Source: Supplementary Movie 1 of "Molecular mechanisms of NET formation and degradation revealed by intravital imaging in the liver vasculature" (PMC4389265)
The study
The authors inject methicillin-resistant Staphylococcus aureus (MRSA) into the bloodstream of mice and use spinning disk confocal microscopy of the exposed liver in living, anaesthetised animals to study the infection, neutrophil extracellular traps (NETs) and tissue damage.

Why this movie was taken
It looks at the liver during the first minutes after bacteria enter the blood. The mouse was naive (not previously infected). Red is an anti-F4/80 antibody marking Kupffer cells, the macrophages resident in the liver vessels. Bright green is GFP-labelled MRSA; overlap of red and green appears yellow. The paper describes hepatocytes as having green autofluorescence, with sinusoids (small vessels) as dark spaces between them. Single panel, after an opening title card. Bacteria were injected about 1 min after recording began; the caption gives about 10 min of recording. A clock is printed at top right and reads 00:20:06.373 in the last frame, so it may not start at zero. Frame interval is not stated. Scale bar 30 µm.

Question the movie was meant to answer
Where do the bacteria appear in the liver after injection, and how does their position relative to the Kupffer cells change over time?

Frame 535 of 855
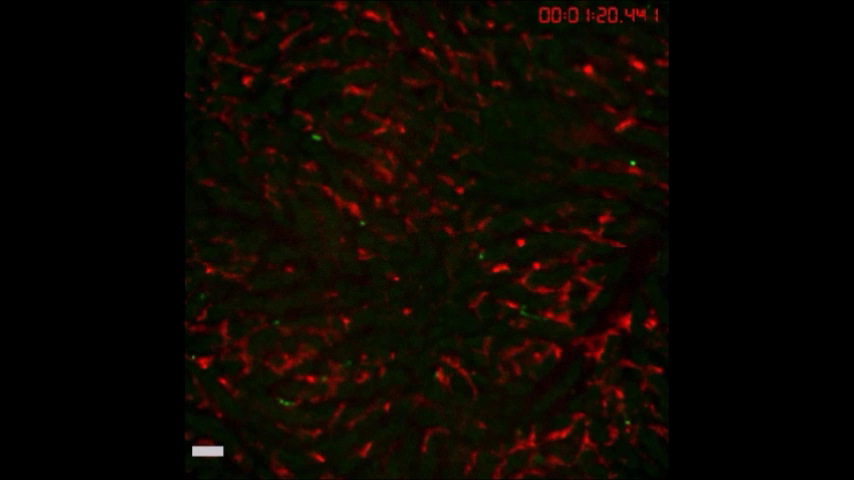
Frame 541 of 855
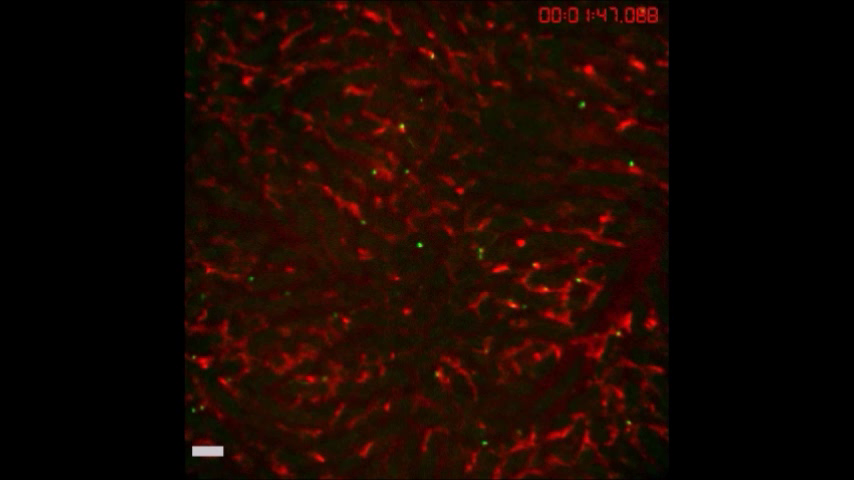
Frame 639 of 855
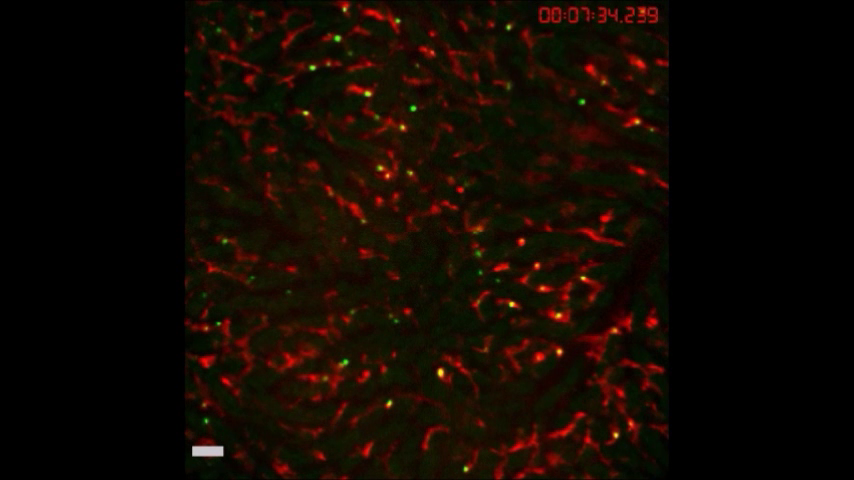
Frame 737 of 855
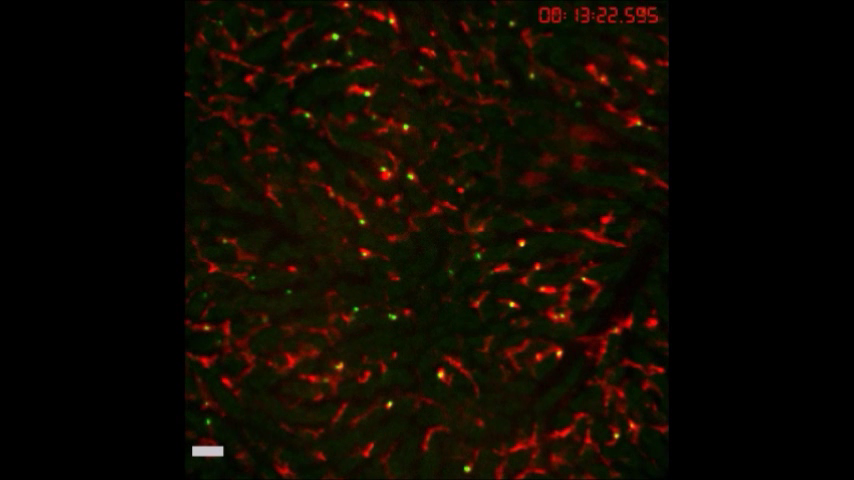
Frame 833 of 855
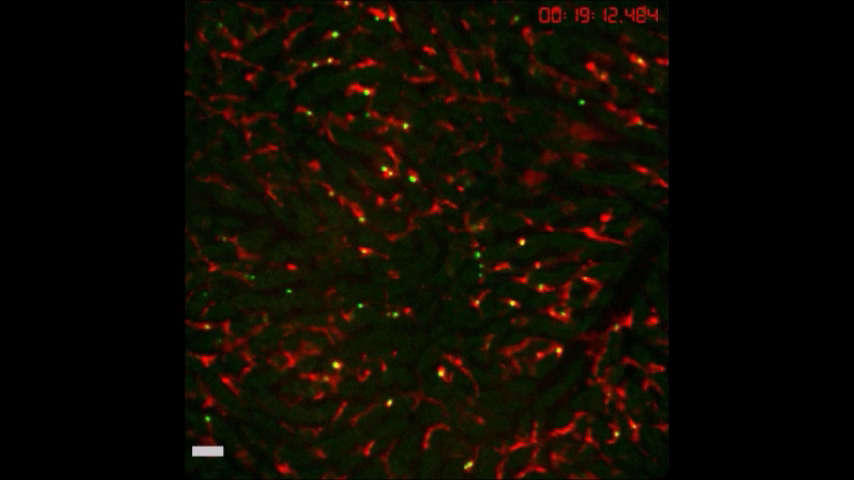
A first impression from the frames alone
An already arrested bacterium is drawn steadily into a loaded Kupffer cell whose body does not migrate. Frames (earlier notes): a GFP-MRSA point about 13 µm from a loaded Kupffer cell closes on it at roughly 2 µm per minute from about 8:30, gains F4/80 overlap and merges by about 12:28. Established: S. aureus is non-motile, and free blood flow is far faster than this. Inference: capture has two steps, arrest on a thin process below F4/80 detection or on another surface, then transport to the body along a retracting or surfing process. That would give a Kupffer cell a reach beyond its labelled outline. Local tissue creep or an unlabelled carrier cell could also explain it.

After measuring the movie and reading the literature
A caught bacterium slides into a Kupffer cell
In one case among 67 tracked green spots, a Staphylococcus aureus bacterium that had stopped in a liver vessel about 13 µm from a bacterium already held by a Kupffer cell crept about 11 µm to it over six minutes, beside a macrophage-stained strand that was there beforehand, while the surrounding cells stayed still.

First, what cannot be tested. The movie has no membrane, actin, neutrophil or platelet label, one focal plane and 27 s sampling, and no other movie of the paper is described as carrying these labels. The mechanism is therefore inference, and the evidence is one event in one mouse.

The event itself is real. A green MRSA spot appears near the left edge between 4:28 and 4:54. It drifts outward to 13.3 µm from a spot already in an F4/80-positive Kupffer cell, turns, and from about 8 min closes at 2.1 µm/min (R2 0.96), becoming one unresolved spot at about 13:20-13:50. The host spot barely moves, and 91 local patches shift at most 1.45 µm. Tissue creep does not explain it.

The proposed biology needs trimming. The first reader suggested a process below F4/80 detection that extends the cell's reach. Yet before any bacterium arrived, a red strand already joined the loaded spot to a second red element: 52-55 grey levels at its weakest against about 19 at a comparable distance on the far side. The bacterium travelled beside this strand and joined its ridge late. The strand then dimmed no more than red structures elsewhere, so it was not visibly reeled in. Transport on or in a standing process, or lamellipodial uptake, fits better. A thinner process alongside cannot be excluded, nor can an unlabelled carrier or flow-driven creep. The outward excursion and the offset from the ridge count against the simplest version.

It is not the rule in this field. Of the eight fastest of 67 tracks, only this one shows the whole sequence; one other shows a shorter merge. Red/green rose in five, was flat in one and fell in two that moved away from or off red. A field-wide bias toward red (15 of 28 against 8.3 expected) is confounded and only suggestive. Early red on the bacterium is mostly bleed-through, and summed green falls as the spots merge, so entry into one compartment is not shown.

The paper reports immediate capture and green turning yellow, not this transport; Figures 1-3 and the supplement legends do not show it. The nearest known work is intravital imaging in which Kupffer protrusions hold particles that a static body takes up over ten minutes. Macrophage lamellipodia take up adherent E. coli at 1.6-1.7 µm/min in vitro. What is left as new is a speed and distance for one whole bacterium in a living liver, ending at an already occupied site.

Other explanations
1) Tissue creep or stage drift: excluded in plane (<=1.45 µm against about 11 µm). 2) Unlabelled carrier such as a neutrophil or platelet aggregate: not testable without labels; about 0.15. Ending at the loaded spot counts mildly against it; the early outward then inward motion counts mildly for it. 3) Creep on endothelium under flow: flow direction unknown; reversal counts against a steady push; about 0.1. 4) Lamellipodium engulfing the bacterium: included in the best explanation; in vitro rate 1.6-1.7 µm/min. 5) Transfer between two touching Kupffer cells: unresolved. 6) Overlap in projection rather than entry into one compartment: not excluded; summed green flux falls from about 6200 (9:21) to 2600 (13:23).

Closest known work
Nearest opened: PMC9525399: mouse liver intravital, F4/80-labelled Kupffer cells with motile protrusions and static bodies; particle aggregates held by protrusions, then taken up over up to 10 min. Same sequence and time scale; differs in cargo (nanoparticles, LPS), and no single-particle speed in the passages read. Left as new: distance and speed of one whole bacterium, and its arrival at a spot already occupied. PMC12402336 (opened): Salmonella carried inward in dendrite-like pseudopods at about 0.12 µm/min, in vitro, slower. PMC3791455 (opened): surface-bound E. coli taken up at 1.6-1.7 µm/min after lamellipodium contact; filopodia alone do not move them; cites Kress 2007 for pulling (PMC1913848, not available). PMC7527534 (opened): review, scanning Kupffer protrusions and rapid MRSA capture. PMC13722319 (opened): review, no such transport in passages found. PMC12705745 (opened): Kupffer tethering of bacteria, no post-arrest transport in passages found. PMC2518865 (abstract only): virus particles along HeLa filopodia. PMC4927025 (not available).

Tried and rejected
Drift as cause: rejected. Early red as F4/80 acquisition: mostly bleed-through. Invisible process as a necessity: disfavoured, a red strand precedes arrival. Strand retraction: not supported, dimming follows the whole red channel. A general tendency inward: not supported by the eight fastest tracks. Red/green rose in 5 (including this one), was flat in 1 and fell in 2, which moved away from or off red; the fastest, 15 µm, is a dim, less straight track (0.68). Field-wide, movers of >=4 µm ended on higher red in 15 of 28, against 8.3 expected by rotation; starts are not random and the red map overlaps early bacteria, so this is suggestive only. The automated convergence search missed this event because the tracker fuses the spots; not used.

